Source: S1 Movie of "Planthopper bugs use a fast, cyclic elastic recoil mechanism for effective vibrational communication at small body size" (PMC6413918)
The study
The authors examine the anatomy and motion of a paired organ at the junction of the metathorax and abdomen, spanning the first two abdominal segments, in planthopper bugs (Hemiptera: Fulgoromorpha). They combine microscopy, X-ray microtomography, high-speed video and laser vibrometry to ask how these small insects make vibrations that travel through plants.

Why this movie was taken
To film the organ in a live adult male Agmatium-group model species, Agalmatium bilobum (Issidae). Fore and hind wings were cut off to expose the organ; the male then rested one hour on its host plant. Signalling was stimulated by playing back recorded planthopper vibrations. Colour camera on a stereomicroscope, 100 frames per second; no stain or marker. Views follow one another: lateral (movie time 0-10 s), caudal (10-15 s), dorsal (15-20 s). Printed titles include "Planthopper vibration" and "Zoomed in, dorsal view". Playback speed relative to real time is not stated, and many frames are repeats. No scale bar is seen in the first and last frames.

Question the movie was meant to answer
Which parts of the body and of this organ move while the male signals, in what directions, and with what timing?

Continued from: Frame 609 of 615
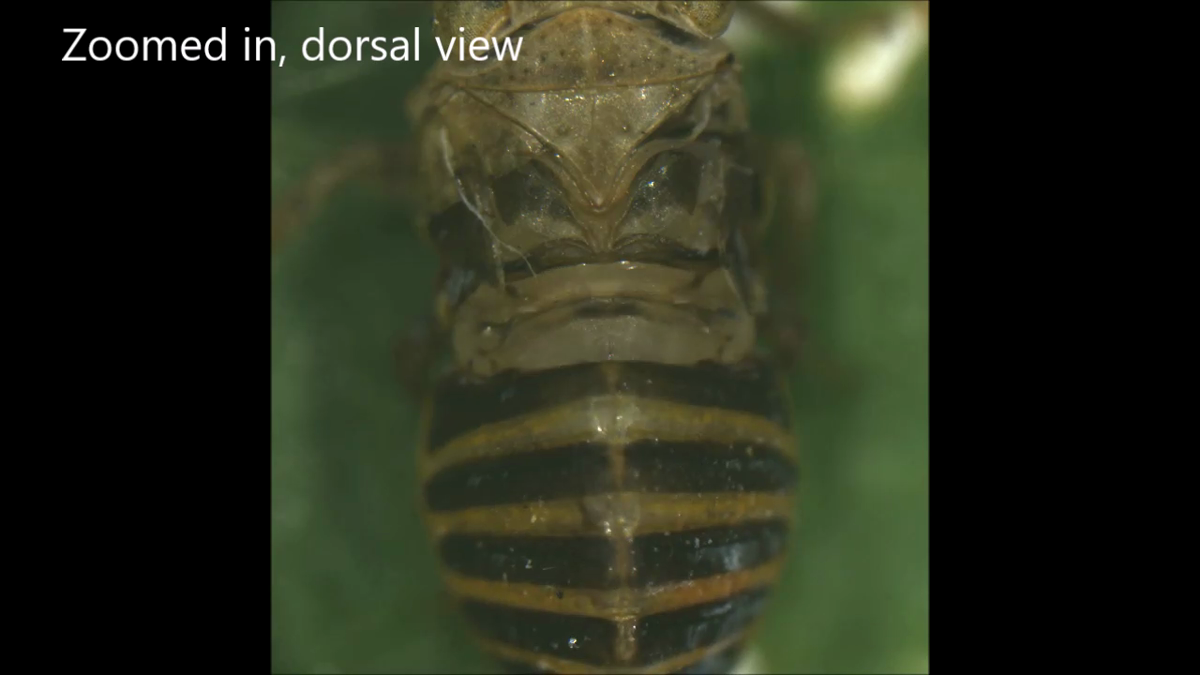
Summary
The male jerks his abdomen up against a braced thorax and drops it again, and his planted legs probably carry the reaction force into the stem. At 0-10 s (side view) he makes about 30 strokes, evenly spaced at roughly three per second of movie time, with no pause. Each tips the abdomen by about 4 degrees about the waist and lifts its tip by about 6% of its length, while head, thorax and feet do not measurably move with the stroke. Comb-like edges mark shifts completed within a video frame or so.

From about 10 s, a closer lateral view shows seven raised episodes. Raising brings the dorsal tergite edges headward, shortens the pale plates of the first segments and swings the spiracles dorsally. Lowering reverses this and opens several folds. The pivot lies near the lower end of the first dark tergite.

From about 15 s, in dorsal view, the same plate loses its paired glints five times, on both sides together, with small headward shifts behind it. In all three views the lowered posture fills about three quarters of the time and the raised one is brief. Other work classes the planthopper organ as an elastic recoil device [PMC10890781]. Muscles, stored energy and plant vibration are not visible here.

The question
Largely for parts and directions, partly for timing. The abdomen moves as a nearly stiff body, pitching dorsoventrally, while the first-segment dorsal plates fold and lengthen; the metathorax, translucent strut and yellow plate barely move. Frames 79 and 87 show the whole-body tilt, 301 and 455 the paired plate shapes and pivot, and 541-609 the symmetry and headward shift on raising.

Strokes recur regularly within each view, about every 0.3, 0.8 and 1 s of movie time in turn. These differences may reflect playback speed as much as the animal, so real frequency and stroke speed remain unknown. Waist and tergites are at similar stages in the few partway images, so any lead of the waist is short or absent. The two sides look synchronous at this resolution, and sideways motion is almost nil in dorsal view. The second view is titled lateral, so I saw no caudal view.

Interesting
1. The pale plates refold along the same lines in each lowered posture (321, 379, 455), and every stroke has nearly the same size. The cuticle may have built-in creases between stiffer areas that set two stable shapes. The repetition is sure, bistability a guess. Push a freshly killed male's abdomen through the stroke while measuring force, and map stiff and rubbery cuticle by autofluorescence.

2. The male rests lowered for about three quarters of each cycle and jumps up only briefly. The rest could be a loading phase, or simply muscle recovery. The uneven cycle is fairly sure, its meaning a guess. Record muscle activity during the lowered phase, together with high-speed video at a known frame rate.

3. The tergites show little telescoping as the abdomen pitches, and the abdomen stays clear of the stem. Its mass may therefore act as an inertial load shaping the signal. Confidence is good for stiffness, low for function. Add tiny weights to the abdominal tip and measure stem vibration by laser.

